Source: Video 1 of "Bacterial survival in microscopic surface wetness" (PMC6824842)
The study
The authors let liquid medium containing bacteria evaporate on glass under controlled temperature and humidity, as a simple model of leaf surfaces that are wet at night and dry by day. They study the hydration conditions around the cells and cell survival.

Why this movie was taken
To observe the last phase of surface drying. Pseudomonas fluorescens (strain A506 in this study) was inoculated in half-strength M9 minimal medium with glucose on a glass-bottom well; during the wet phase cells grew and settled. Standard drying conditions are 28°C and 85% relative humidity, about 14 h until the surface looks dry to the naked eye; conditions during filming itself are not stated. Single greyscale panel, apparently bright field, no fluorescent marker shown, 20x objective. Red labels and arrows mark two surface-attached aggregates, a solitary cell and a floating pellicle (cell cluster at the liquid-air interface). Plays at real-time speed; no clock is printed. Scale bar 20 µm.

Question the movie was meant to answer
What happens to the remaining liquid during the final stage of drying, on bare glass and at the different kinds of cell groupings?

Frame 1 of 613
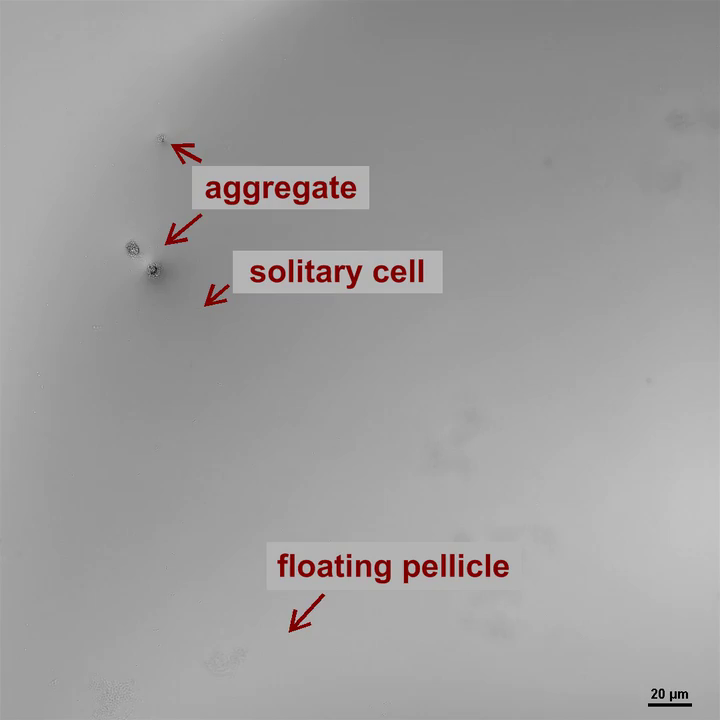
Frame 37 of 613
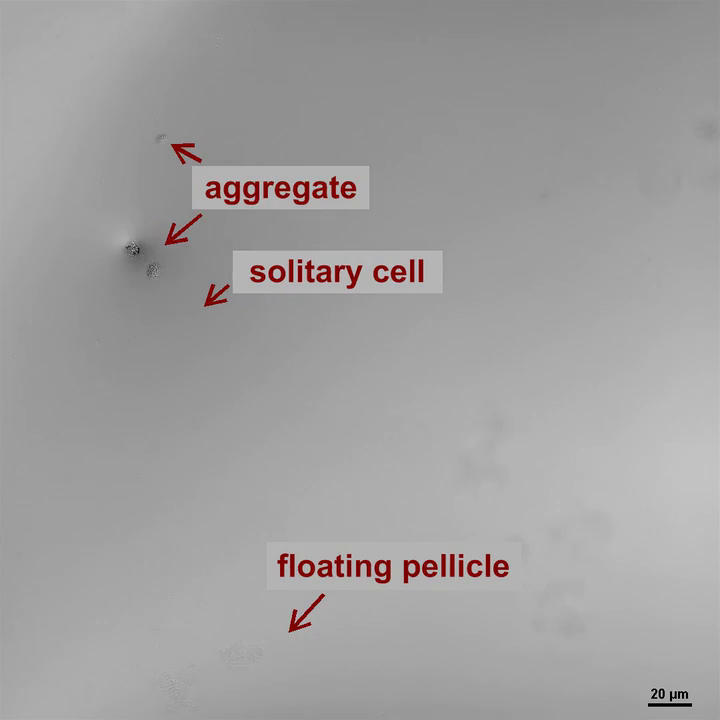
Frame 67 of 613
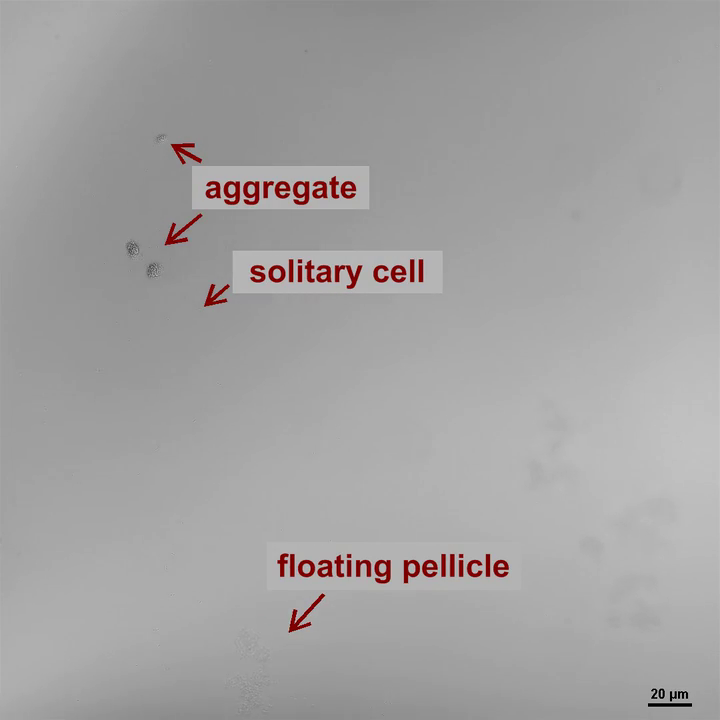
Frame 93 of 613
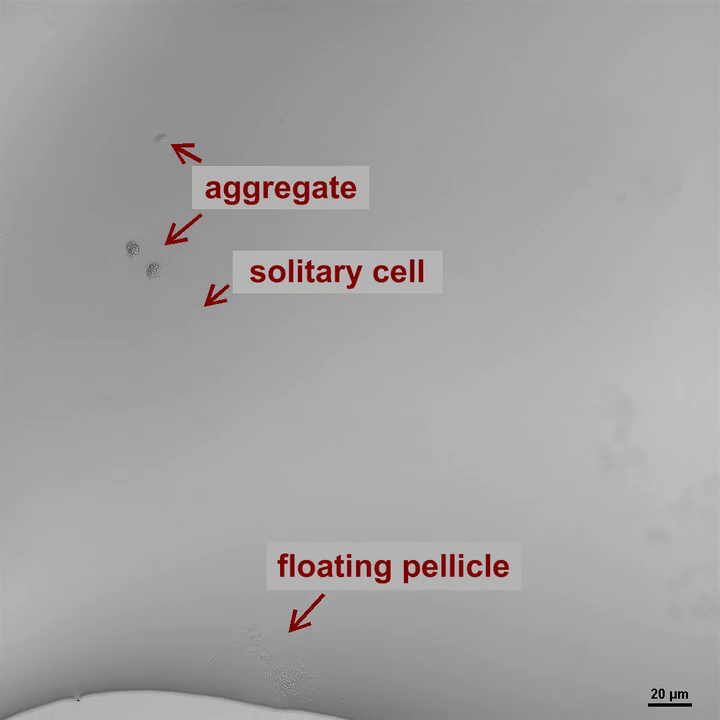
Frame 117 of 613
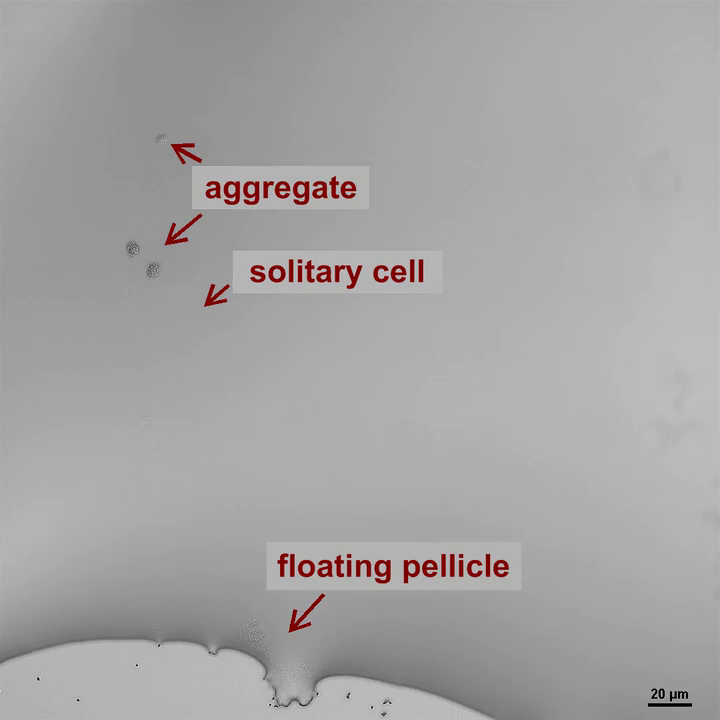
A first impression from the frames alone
Floating rafts drift nearly as fast as the drying front later retreats, partly along the front: the last stage may involve sideways withdrawal of liquid as well as evaporation. Seen: one recognisable raft moves about 100 µm in 116 frames (rough estimate, about 0.85 µm per frame), mostly sideways and only slightly away from the future dry side. It largely keeps its shape. The drift starts well before the contact line appears near frame 80, and the line then retreats at about 0.9-1.1 µm per frame. Known: evaporation at a pinned edge usually drives flow toward that edge, and salt enriched at a thin edge tends to pull the surface toward it; this drift does neither. Inference: the liquid may be sliding or dewetting as a body into a deeper pool, or a surface-active product enriched at the thin edge may push the surface away. Some Pseudomonas strains make biosurfactants, but the movie does not show this strain doing so. If withdrawal matters, cells are sorted by whether they ride with the liquid or are stuck to glass.

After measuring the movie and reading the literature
Last water film partly slides away while drying
Just before the glass goes dry, floating clumps of bacteria start moving together about as fast as the wet edge later retreats, and a sister movie shows a moving edge sweeping over a still thin film and setting the liquid behind it in motion, so the last stage seems to involve liquid sliding sideways as well as evaporating; why it slides was not tested.

First, what is missing. No film thickness, cell-free drying movie, surfactant control or levelled stage is available, so the cause is untested. Some measurements oppose the simplest picture of a rigid slide: in Video 3 the moving windows average only 0.31 µm per frame away from a front that moves about 1.2, 196 of 807 go the other way, and the gap between the moving line and the front narrows slightly.

The drift itself is real. In Video 1 all four deeper rafts that could be tracked, and one free dot, start slowly and reach 0.9-1.3 µm per frame while attached aggregates stay fixed. The best-tracked raft is nearly at rest at first and then holds about 1.2 µm per frame; the front retreats at about 1.05 and later slower. Motion is first sideways, later also away from the dry side. Two pellicles next to the coming front are slow and become trapped.

A second sign: refraction halos of three of three attached aggregates snap off by frame 61, as if the film thickened over them. That reading is inference.

Video 3 shows the order of events. A dark line sweeps over a thin film whose fringe-like contours had been still. In the same frames, windows behind the line move (for example 138 of 322) and those ahead hardly do (5 of 382). At equal distance from the front the contrast remains (35% of 524 against 0% of 116). At 91 matched sites, 42 move more after the line, none more before and 49 show no change. Fourteen of fourteen aggregates with a clear halo drop lose it after the line and before the front; eight more were unclear. Four of eight rafts were displaced 33-85 µm away from the dry side. Video 2 repeats this weakly.

So part of the retreat is probably liquid drawn aside, possibly as a ridge moving over a thin film. A rough sum from well volume, drying time and the printed times in Fig. 2E says evaporation alone would need an implausibly flat film (inference), and the measured brine strength implies liquid that cannot evaporate away in the chamber. Capillary dewetting, salt-driven contraction, tilt and biosurfactant remain open. Sorting of cells is only a possible consequence.

The paper describes a receding front and pinning; the passages and six figures opened do not report this motion. Rims of dewetting films are known (PMC5040479). New is the sequence seen in drying bacterial films.

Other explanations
1. Evaporation alone, rafts carried by an unrelated current (about 15-20%). For: raft direction turns and is partly along the front; 196 of 807 movers in Video 3 go towards the front; the gap does not widen. Against: motion switches on at a travelling line with 0 of 91 matched sites moving more before it; halo loss 14 of 14 after it.
2. Biosurfactant as the main driver (about 10-15%; a cause of withdrawal, not an alternative). For: another P. fluorescens strain changes wetting in M9 (PMC9603562). Against or untested: no strain or spent-medium control; beads in M9 without cells also end as droplets, but that drying was not filmed.
3. Salt-driven (solutal Marangoni) contraction or plain capillary dewetting: both would produce withdrawal and cannot be told apart here.
4. Tilt, draught or plate handling as a contributor (about 15%): direction turns within about 120 frames of Video 1; no levelling information. Video 3 repeats the line-then-front order, but tilt could act there too.
5. Halo loss by focus change or aggregate collapse rather than thickening (about 15%): aggregates stay in place and in focus and the halo loss follows the line.
6. Stage drift or splicing (under 2%): 0 px drift of attached aggregates.

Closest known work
Nearest opened: PMC5040479 (passages). Same: a film dewets with a rim receding at constant speed; it notes that water films on glass break into puddles. Differs: non-volatile oil on Teflon, no cells, no thin film ahead. What is left as new: seeing liquid set in motion by a travelling edge, with rafts carried and aggregates re-covered, in the last seconds of bacterial surface drying.
PMC8076497 (passages): same group's review; expects floating pellicles to affect microscopic wetness and says biosurfactants are unstudied there; no withdrawal.
PMC9603562 (passages): P. fluorescens corner flow by rhamnolipids; PDMS corners, mm per hour, another strain.
Abstracts only: PMC5995853 (drag on a surface colloid rises as a film thins; fits slow pellicles near the front); PMC6289994 and PMC9536018 (depinning by sugar; Marangoni transport in glycerol drops).

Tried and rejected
Went against the reading: gap between line and front shrinks slightly instead of widening; mean mover speed in Video 3 is about a quarter of the front; 196 of 807 movers go towards the front; 3 of 8 rafts barely move; 49 of 91 matched sites show no change, many probably holding attached cells; near-front pellicles are slow.
Earlier count corrected: my first report gave 15 halo losses, one of which I had counted at the rounded threshold (5.0); the coded count is 14 of 22, and the earlier lag range 41-109 for 12 aggregates becomes 51-109 for 11. The same report called 340 µl a leaf-wash volume only; it is the standard load.
Discarded tracks: boxes locked onto printed labels (raft B in a check, raft C2), the top-right raft that jumped to a fixed mark, pellicle 1 after frame 97. A lower-right fringe patch held static aggregates and did not discriminate. The line position is a straight-line fit to dark-band times over columns 420-560 of the same movie and extended to x about 650, so it is not an independent test. Windows within one movie are not independent samples.

